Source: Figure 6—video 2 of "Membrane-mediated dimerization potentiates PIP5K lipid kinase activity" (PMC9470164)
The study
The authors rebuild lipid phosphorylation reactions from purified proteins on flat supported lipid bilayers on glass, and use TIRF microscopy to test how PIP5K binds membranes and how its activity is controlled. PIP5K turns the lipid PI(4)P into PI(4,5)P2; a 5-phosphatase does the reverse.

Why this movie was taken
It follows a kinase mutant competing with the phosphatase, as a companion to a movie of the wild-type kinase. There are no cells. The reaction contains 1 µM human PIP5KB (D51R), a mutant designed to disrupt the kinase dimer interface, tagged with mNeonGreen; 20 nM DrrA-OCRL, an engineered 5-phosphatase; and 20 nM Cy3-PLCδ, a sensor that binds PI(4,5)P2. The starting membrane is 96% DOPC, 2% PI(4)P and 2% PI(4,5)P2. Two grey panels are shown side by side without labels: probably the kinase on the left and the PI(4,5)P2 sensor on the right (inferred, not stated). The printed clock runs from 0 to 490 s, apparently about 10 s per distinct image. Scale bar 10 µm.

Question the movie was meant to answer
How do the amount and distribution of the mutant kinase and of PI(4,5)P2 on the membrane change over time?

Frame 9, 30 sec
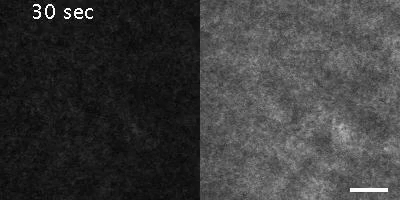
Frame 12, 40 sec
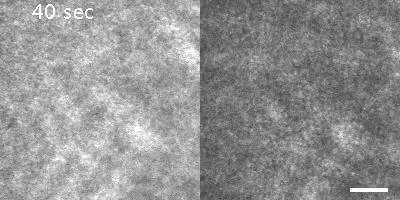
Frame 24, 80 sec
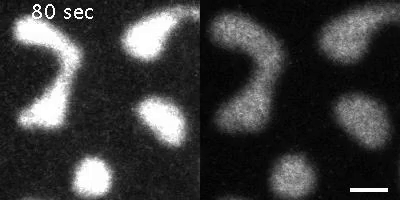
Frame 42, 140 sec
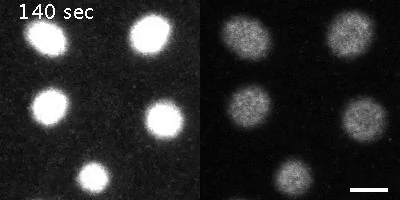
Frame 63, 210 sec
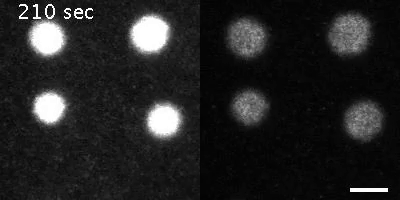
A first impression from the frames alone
Islands round up like droplets, several times faster than they lose area, yet about tenfold slower than free lipid diffusion would allow. Seen: the neck breaks between 100 and 110 s, tips retreat while flanks move outward, and the elongated fragment goes from about 17 x 9 to 13.5 x 10 µm in 30 s while losing only about a tenth of its area. Inference: the shape relaxation corresponds to an effective front diffusion of about 0.3 µm²/s, against the 2-3 µm²/s reported for lipids in such bilayers. Slow membrane-bound kinase may set the border's mobility, or kinase-lipid clusters may have real line tension. Curvature alone at that rate would remove area about four times faster than seen, so the flanks need active outward drive or area conservation.

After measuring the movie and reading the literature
Lipid islands round up faster than they shrink
Patches of the lipid PI(4,5)P2 kept alive by a monomeric kinase round up as their sharply bent borders retreat faster than gently bent ones, and in the one wild-type movie available the same smoothing is about two to six times slower.

Three tests the mechanism needs could not be run: enzyme removal during rounding, lipid diffusion inside the domains, and wild type against mutant at matched kinase density. What follows is description, plus one untested lead.

Seen. After the neck breaks between 100 and 110 s, the upper fragment goes from 17.2 x 9.0 to 13.3 x 10.0 µm in 30 s while losing 13% of its area. It widens at every contour level tried and in both panels, so saturation is not the cause. All four elongated islands became rounder. Clear outward flank motion, though, belongs to this one island of five, with a second widening earlier.

Border speed falls as curvature rises: pooled slope 0.25±0.04 µm²/s, r = -0.75, strong in three of five islands and weak in the two least elongated. Shape decay and area loss give overlapping values, and the area method recovers known values on synthetic islands. A bistable-front simulation tuned on areas puts four of five disappearances within 10 s. Curvature alone at that D removes the islands far too soon, so the reader was right that something offsets it: outward drive or area conservation.

Against this reading: the fragment itself outlasts the movie by 50 s in the simulation, shape and area prefer different D, and an empirical a - b/R law fits area loss better. Mobility drops to 0.09 at 200-250 s, and synthetic islands show that this is not a lack of curvature range. Drive also changes: flat border retreated at 80-110 s, and local v0 is near zero around 190-240 s. A front with changing drive and mobility remains the best description, about 70%; line tension is disfavoured, not excluded.

The wild-type movie shows the same rule from 140 s on, two to six times slower in matched windows, stable when any quadrant is left out. The paper's single-molecule data put D51R at 0.13-0.17 and crowded wild-type kinase mostly at 0.02-0.07 µm²/s (Figure 3F). The order matches. This is one movie against one, at twentyfold different concentrations, so dimer-slowed kinase setting border mobility is a lead only.

The paper shows the islands shrinking and credits weak catalysis. Rounding is visible in Figure 6B-C but, as far as I found, not discussed. The front law is textbook. The measured case and the wild-type/mutant ratio I did not find in print, but the 2019 paper that introduced the assay could not be read.

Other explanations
(1) Line tension of kinase-lipid clusters with area conservation, plus slow loss (about 15%). For: rounding, neck break, flank advance. Against: uniform erosion would make long-perimeter islands lose most area; the data go the other way (R2 -0.56). Not excluded; line tension with another loss law was not modelled.
(2) Curvature with no outward drive: rejected at D 0.25, and the advancing flanks of the fragment (1 of 5 islands clearly) need it.
(3) Exchange between islands, ripening (about 10%). For: a - b/R fits better. Against: all five vanish, none grows in area after 110 s.
(4) Front whose drive and mobility change in time as bound kinase changes: compatible with the dip, a variant of the favoured reading, not tested.
(5) Threshold, saturation or drift artefact (under 2%): contour levels and both panels agree, centroids stay fixed to about 1-2 px.
(6) For the wild-type/mutant difference: kinase concentration, surface density, lipid buffering, bilayer quality or partial pinning. None separated. Complete pinning is unlikely: the one wild-type finger keeps retracting (25.5 to 30.1 µm) and widening (8.8 to 9.6 µm) over 160-490 s.

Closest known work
Nearest opened: PMC9470164 (the source): same movie, shrinkage and kinase diffusion; no border law. What is left as new is the border speed-curvature measurement, its D, and the slower wild-type value.
PMC8617498 (opened): PIP5K against OCRL in corrals, outcome depends on corral size through positive feedback and enzyme number; no moving curved border found in the passages read.
PMC11405805 (opened), PMC7279886 (Rab5 domains; opened), PMC7929972 (wave-pinning models; opened): keyword searches found no measured border-curvature relation.
PMC5746273 (abstract only): theory of bistable fronts pinned by domain geometry. PMC13483921 (abstract only): another kinase-phosphatase system with travelling waves.
Hansen et al. 2019, which introduced the assay: the id I tried was not in the open collection, so unread; it may discuss rounding.
v = v0 - D·k for bistable fronts is established textbook theory.

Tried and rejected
Uniform erosion, loss proportional to area, constant loss: rejected. My earlier explanation of the 200-250 s dip as narrow curvature range: tested on synthetic islands and not supported. First simulation let a domain merge at the image edge and biased its estimator check; for D 0.25 with no drive all islands vanish regardless, so only that result is kept, and the rest was redone with padding. The v0 grid in a check was mis-scaled; only its positive control and observed fit are used. Wild type before 140 s: no usable slope, D -0.02 at 110-140 s. The 2-3 µm²/s lipid value was not found in the source paper, so "tenfold slower than lipids" is unverified here.

